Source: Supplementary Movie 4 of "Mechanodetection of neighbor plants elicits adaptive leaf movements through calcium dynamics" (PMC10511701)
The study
The authors gently touch leaf tips of Arabidopsis rosettes, imitating contact with a neighbouring plant, and ask how touch is sensed and whether a signal passes along the leaf to the petiole. They image calcium and measure leaf angle in wild-type and mutant plants.

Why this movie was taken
It shows a gl1 mutant, which forms no trichomes (leaf hairs), for comparison with wild type. The plant carries the cytosolic calcium sensor UBQ10pro::GCaMP3 (green, brighter when calcium rises). Single panel, seen from above through a stereomicroscope in the dark, with one whole leaf, its tip towards the top and its petiole towards the bottom. Touch is by an inert transparent tag placed against the leaf tip; the band at the top of the later frame is probably this tag. In this experiment touch began at about 2 min and fluorescence was followed for 20 min. The movie plays at 40 x real time. No clock or scale bar is visible in the frames checked. The very bright patches beside the petioles are not identified by the paper.

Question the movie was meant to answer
Does GCaMP3 fluorescence change in a gl1 leaf when its tip is touched, and if so, when and where?

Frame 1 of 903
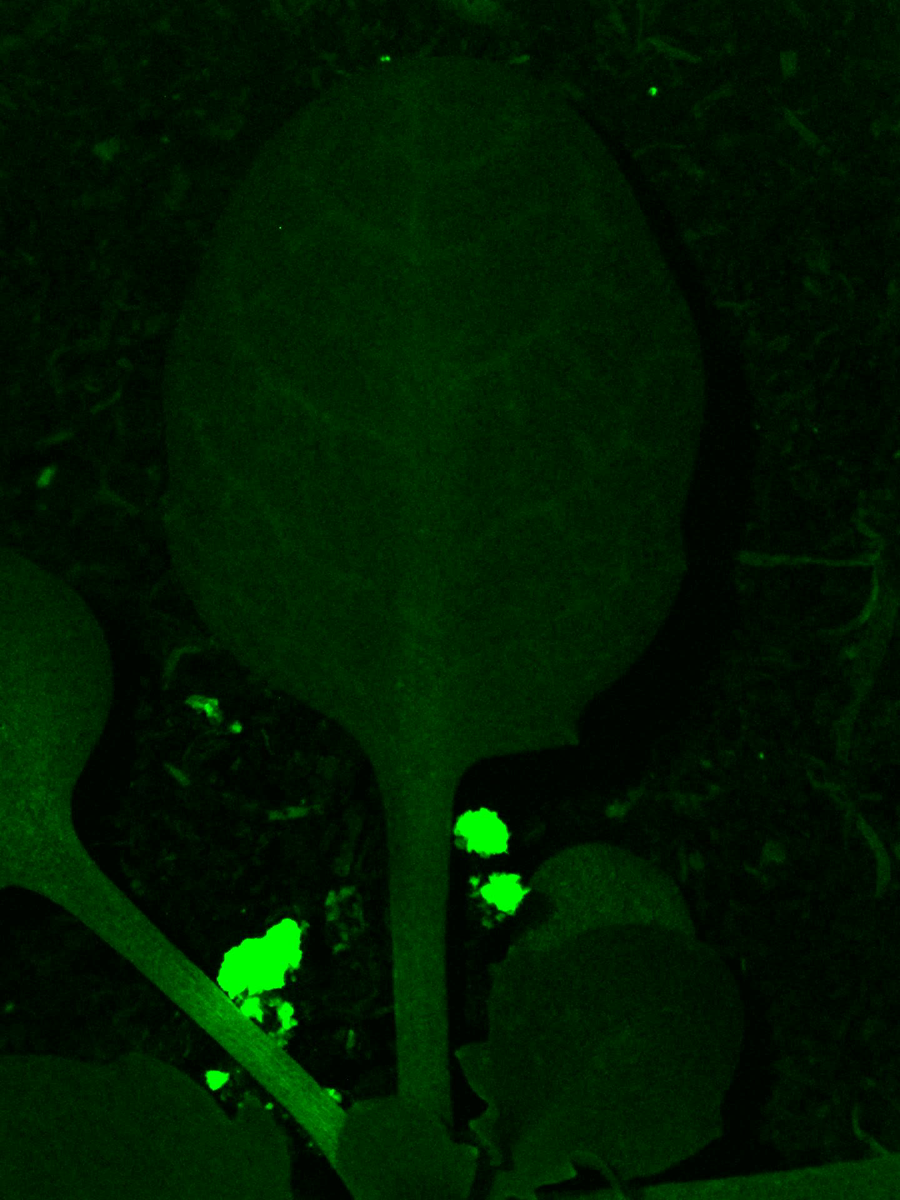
The cells of this gl1 leaf appear to be at calcium rest: GCaMP3 is dim and fairly even across the blade, with no bright focus at the tip and no front moving inward, though one frame cannot rule out slow change. Plant cells normally hold cytosolic calcium near 100 nM by pumping it into the vacuole, ER and cell wall space, so opening channels lets calcium rush in, bind the sensor's calmodulin domain and brighten it.

In other work, bending a trichome raises calcium in the cells around its base, and wound-triggered calcium waves travel along veins with the help of glutamate receptor-like channels. A touched tip could thus signal to the petiole, where faster growth on the lower side lifts the leaf. GL1 is a MYB factor that starts trichome fate, and no hairs stand out on this blade. The coming touch therefore asks whether epidermal cells can sense contact without them.

The midrib and side veins are faintly brighter than the tissue between them, and the neighbouring leaf's petiole is brighter still; sensor amount, tissue thickness or autofluorescence could explain this as well as calcium. The saturated patches lie on the soil outside the leaf, so they are probably not plant calcium signals. No tag is visible at the tip yet.

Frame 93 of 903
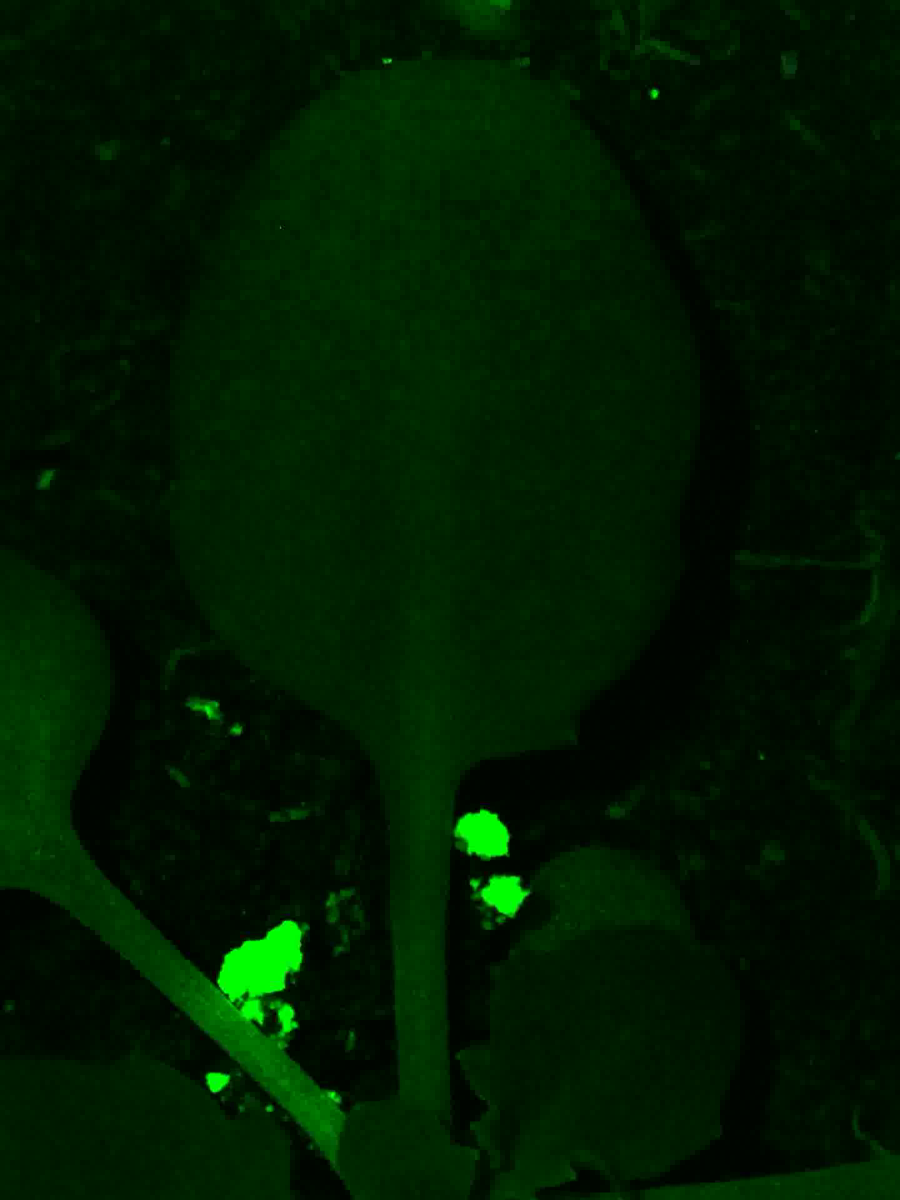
The leaf stays close to calcium rest for almost all of this interval. GCaMP3 in the blade, midrib and petiole neither flares nor spreads, so the unstimulated gl1 leaf gives a quiet baseline of roughly two minutes, if the movie spans the full 20. The side veins lose contrast, but gradually and everywhere in the blade, more like image smoothing than falling vascular calcium.

Only in the last few seconds does the tip half brighten, by about half at the tip and progressively less toward mid-blade, at about the time touch is due. Soil beyond the tip brightens by a similar share, and soil carries no sensor, so the arriving tag probably throws extra light over this region; the blocky texture is compression, not cells firing. A first touch-evoked calcium entry, perhaps through stretch-activated channels in epidermal cells, cannot be excluded. If real, it should outgrow the change in the soil and persist or spread between cells. The basal midrib and petiole show no rise, so nothing has visibly travelled toward the base.

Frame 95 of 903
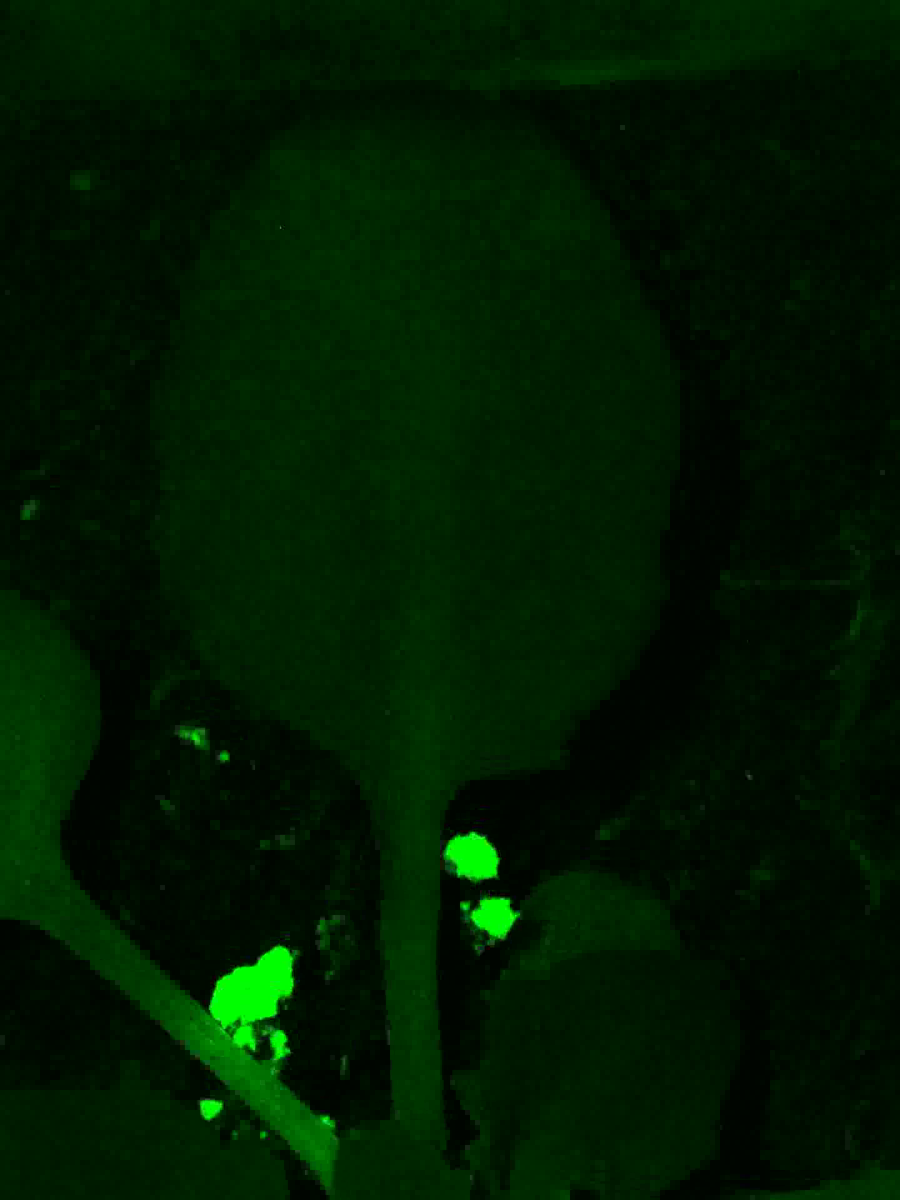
The leaf tip now meets the tag, but its cells show no calcium response yet. The transparent band lies across the tip, so touch has begun or is about to begin; from above, contact itself cannot be confirmed. GCaMP3 shows no bright focus at the tip margin, which is now clearly darker, probably shaded by the tag, and no rise in the basal midrib or petiole. The tip-half brightening seen just before is already fading instead of growing or spreading, which favours stray light over calcium entry.

The leaf and the soil patches shift together, so the pot or camera was nudged; this is not leaf movement driven by growth in the petiole.

Only about 3 s have passed, if the movie spans 20 min. Stretch-activated channels can open within milliseconds, but enough calcium must build up to brighten the sensor in many cells, so this silence does not yet show that hairless epidermis fails to sense contact.

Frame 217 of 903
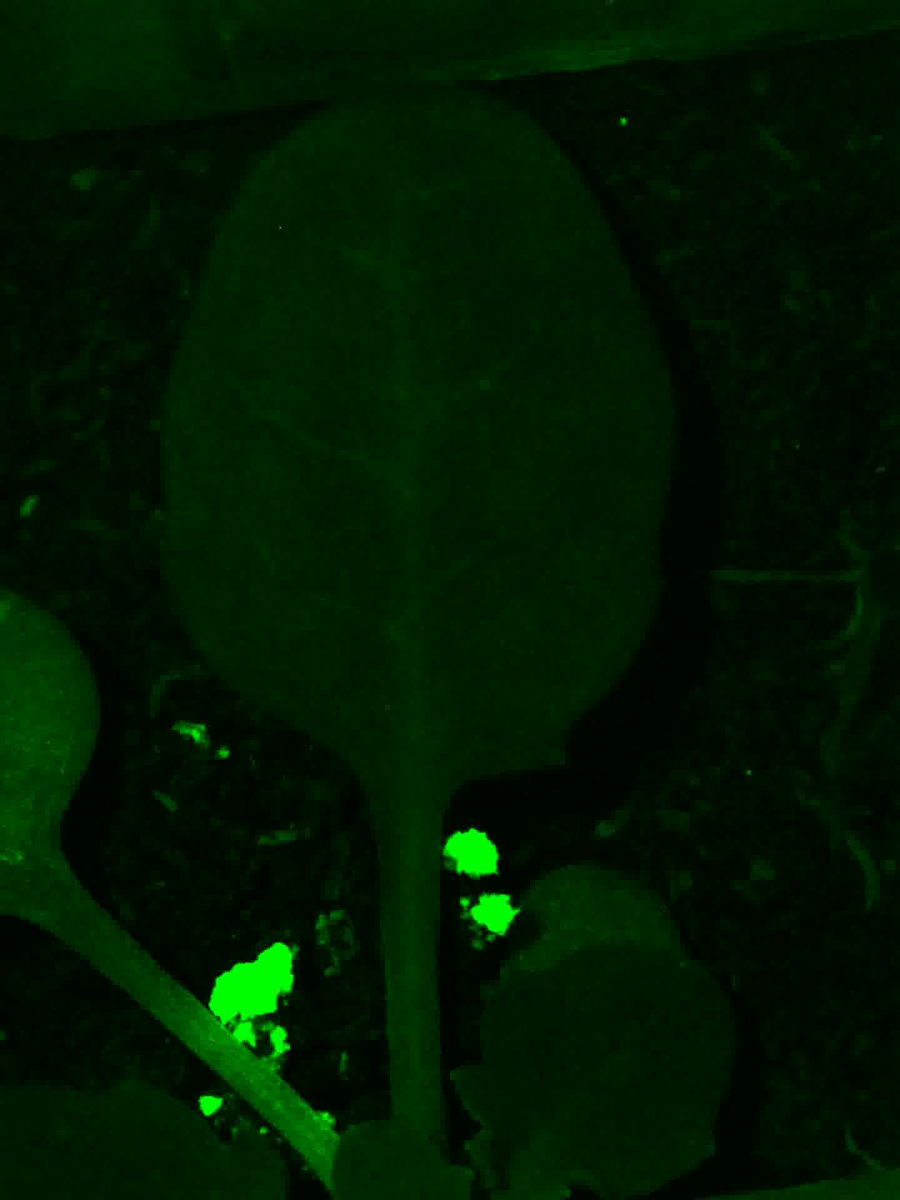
Cytosolic calcium in the midrib and petiole of the touched gl1 leaf probably sinks during almost three minutes with the tag against its tip. GCaMP3 falls by about 10–20% along the midrib, lowest some two minutes after the tag arrived, and the petiole is still declining. Soil signal stays almost constant, so a dimmer lamp does not explain this. No flare appears at the tip and no bright front moves down the midrib. The patchy brightening of the tip half is gone within seconds, as expected of stray light.

The fall is not confined to the touched leaf: another untouched leaf dims by about 10%. The untouched neighbour whose long petiole crosses below instead brightens by about a third through its visible blade, peaking about two minutes after the tag arrived, then begins to fade. Its cells probably raised calcium, either spontaneously or because the whole pot was moved.

Wound signals reach other leaves within about 20 s (PMC12411437), but gentle touch is slower: in the authors' wild-type touch movie the tip peaks only about 11 min after contact. The missing flare is therefore not yet evidence that hairless epidermis cannot respond.

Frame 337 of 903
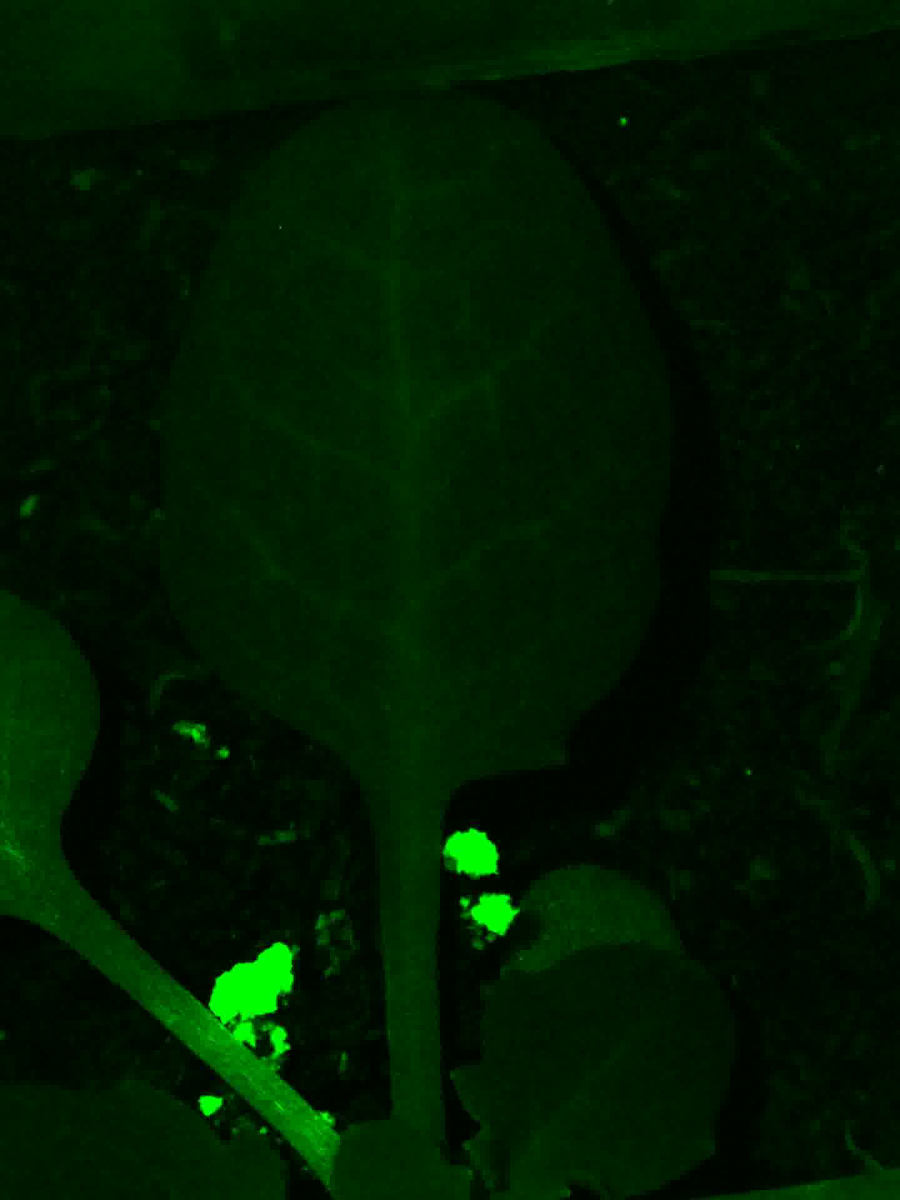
Calcium in the touched gl1 leaf passes its low point and starts to recover, about five minutes after the tag arrived if the movie spans 20 min. GCaMP3 reaches its minimum first along the midrib, about a minute later in the petiole (about 15% down), and later still between the veins, where it is 10–17% below the pre-touch level. The tip half of the midrib is first to return to its starting brightness, while the petiole has only begun to climb. The tip margin shows no flare, and no bright front runs into the petiole.

The veins therefore stand out more for two reasons: the tissue between them dims while vascular tissue, mainly in the tip half, brightens. Recovery argues against simple bleaching, and steady soil argues against a lamp change. An untouched leaf dips and turns upward too, and the youngest leaf is brightening, so the change is probably not specific to touch.

The untouched neighbour's blade has fallen back from its surge within about two minutes of the peak, as expected when pumps clear a calcium transient, and fine streaks remain near its petiole.

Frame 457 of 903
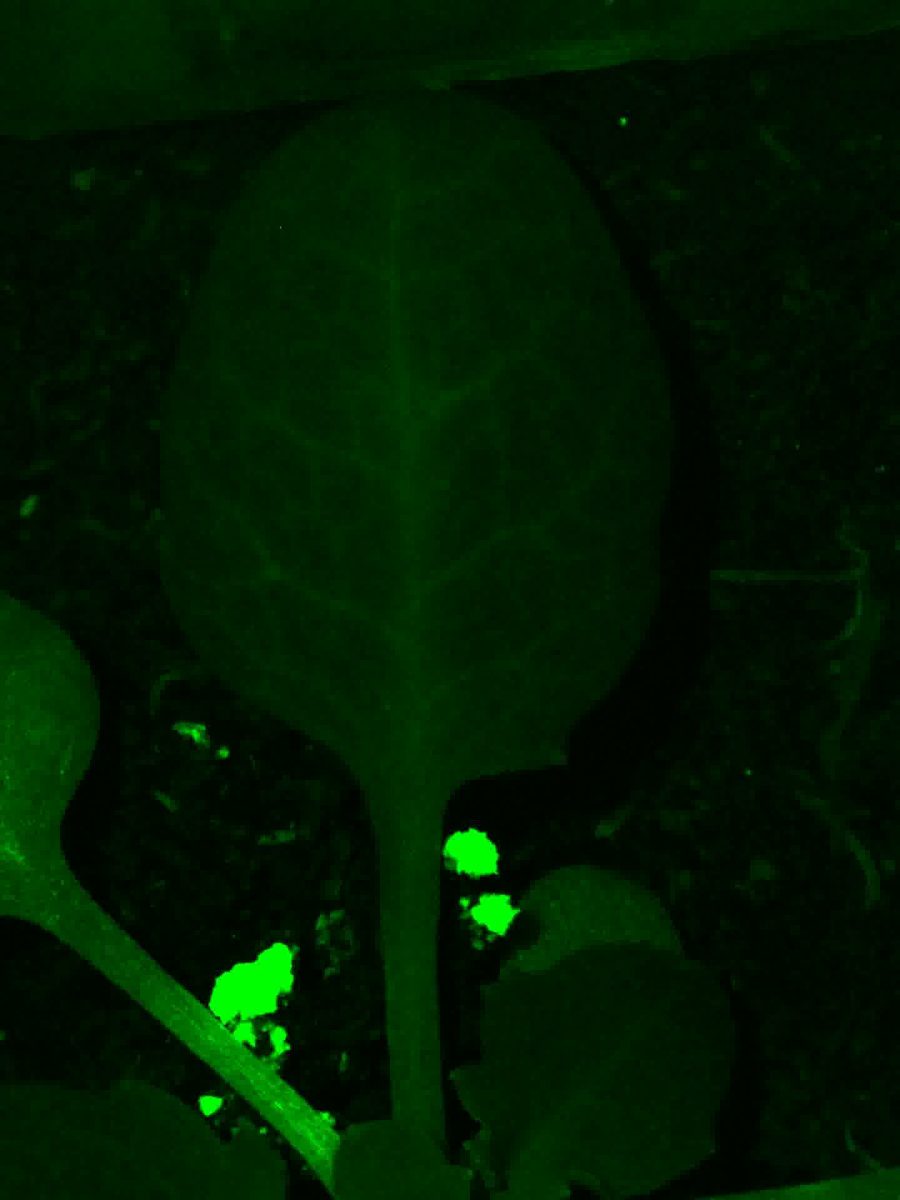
The touched gl1 leaf now raises its GCaMP3 signal slowly along the midrib and into the petiole, about eight minutes after the tag arrived if the movie spans 20 min. Mid-leaf midrib is about 25% above its pre-touch level, and the petiole has climbed back to that level from its trough. The tip half of the midrib recovered first, then the base, then the petiole, so recovery does run from tip to base, over several minutes.

This is not the touch signal of wild type, in which the contacted tip itself is already flaring at this delay in the authors' companion movie. Here the tip margin stays low under the tag, and no bright peak travels. Untouched leaves rise over the same minutes, so a plant-wide cause, perhaps the continuous blue excitation, is more likely than relay from the tip; a weak touch contribution to the order cannot be excluded.

Finer side branches now stand out between the main veins. The untouched neighbour's blade begins a second brightening, with fine streaks near its petiole, so its cells fire again without any visible link to the touched tip.

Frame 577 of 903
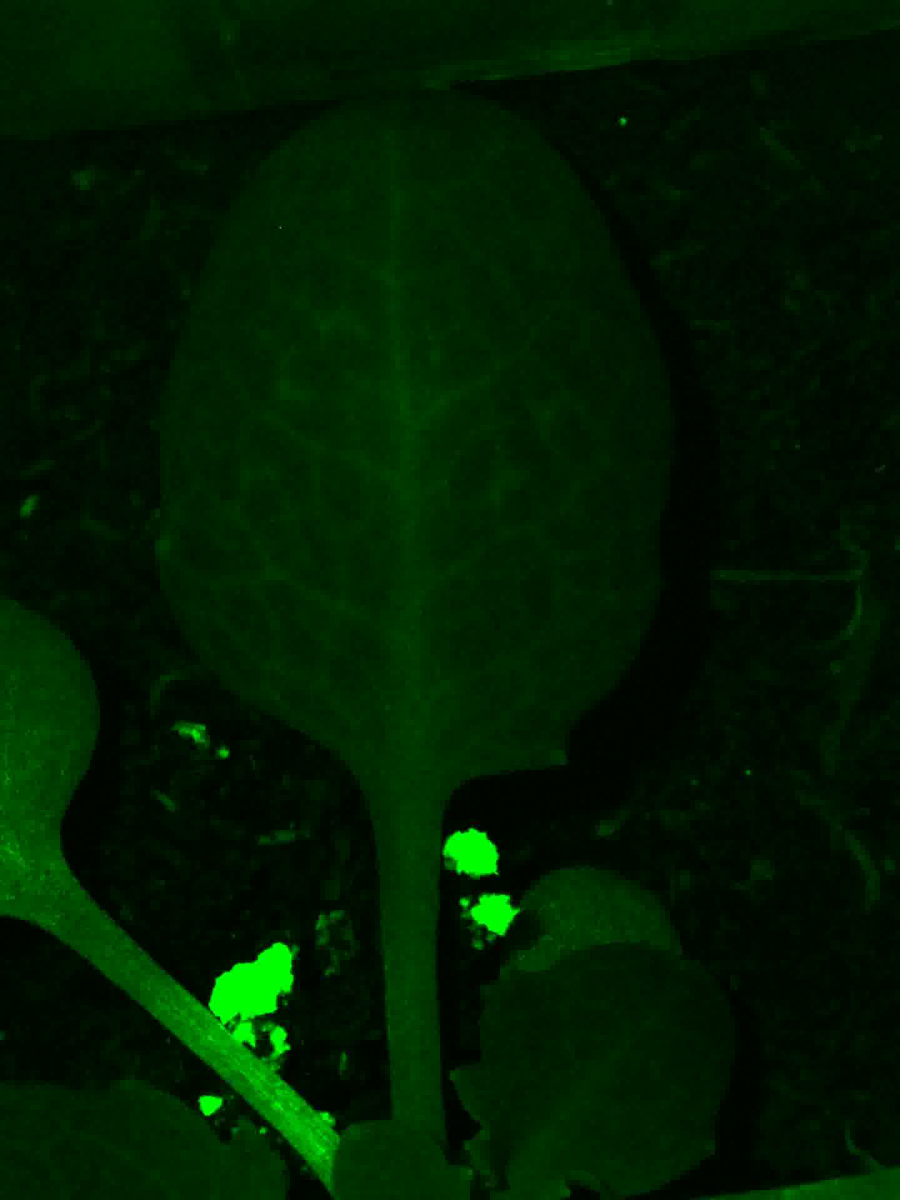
Calcium probably keeps rising through the whole rosette, almost eleven minutes after the tag arrived if the movie spans 20 min. GCaMP3 in the touched leaf's midrib is now about 40% above its pre-touch level, its petiole and blade around 10% above, and untouched leaves have gained a similar 10–20%. Soil changes far less, so this is mainly plant signal. The tip margin climbs only slightly, without the local flare a touched wild-type tip gives at this delay.

The finest veins now form a sharp meshwork, and in the last minute brighter patches emerge in mid-blade on both sides of the midrib. Blue excitation could drive the shared rise: in other work blue light raises cytosolic calcium through phototropins (PMC4915525). Chloroplasts moving to the side walls could also change how much signal escapes.

The untouched neighbour completes a second surge: its visible blade brightens by about a third, peaks around nine minutes after the tag arrived, and is already fading. Two rises about seven minutes apart in the same cells look like slow spontaneous calcium transients, which fixed sensor differences cannot produce.

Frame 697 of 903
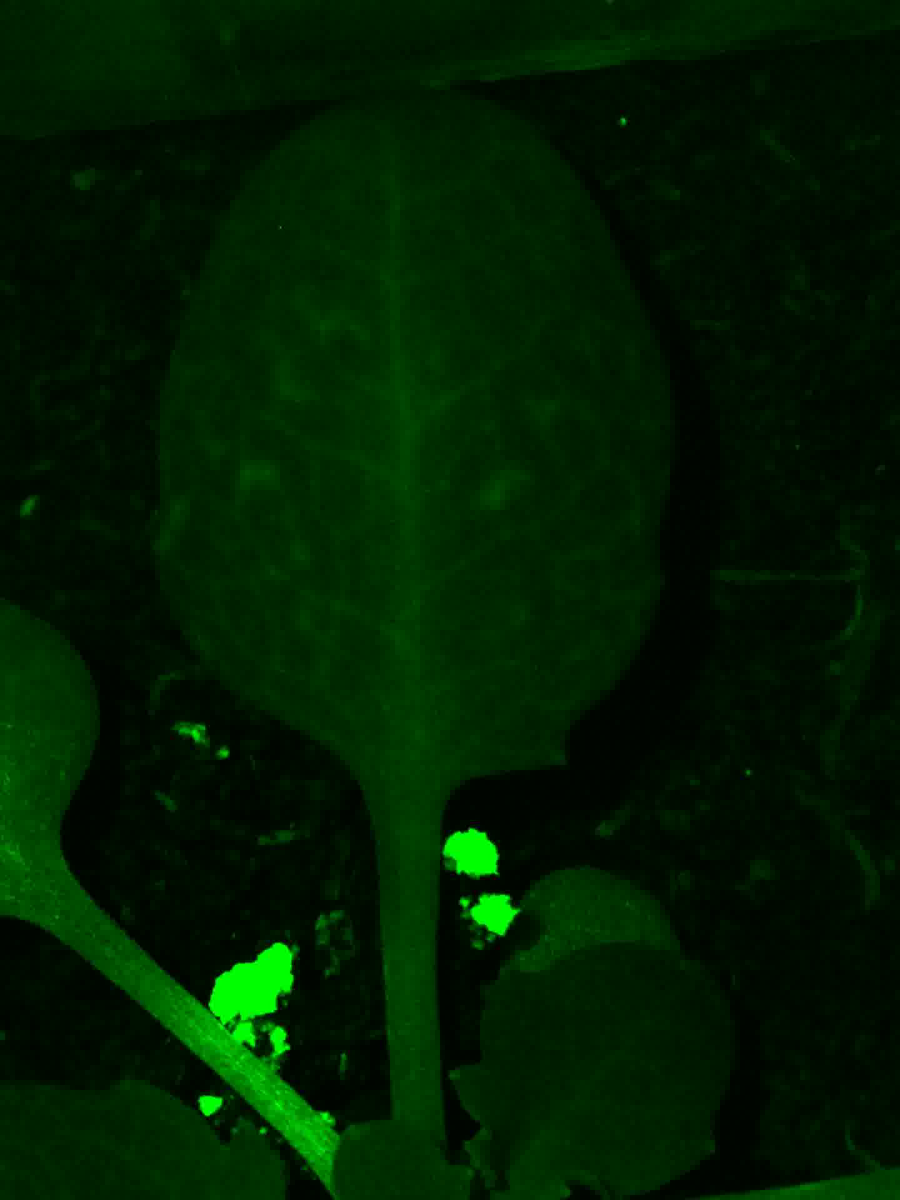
Small groups of cells in mid-blade raise calcium slowly and in place, on top of the rise that continues through the whole leaf, about thirteen minutes after the tag arrived if the movie spans 20 min. The faint patches become distinct islands on both sides of the midrib, with another near a margin, each roughly a quarter brighter than its surroundings. Those nearer the tip have just peaked while those farther toward the base are still brightening. Each stays where it is and barely recruits the tissue between, so the activity moves baseward as separate islands firing in turn, not as a front.

GCaMP3 in the midrib is now about 55% above its pre-touch level and in the petiole more than 20% above. Untouched leaves have brightened similarly, so this background rise is probably not relayed touch. The tip margin shows no flare.

Some islands fill spaces between minor veins, so mesophyll or epidermal cells probably contribute. They arise far from the contact and after many minutes. Light-driven local activity is a reasonable guess, though their tip-to-base order means that a slow, delayed effect of touch cannot be excluded.

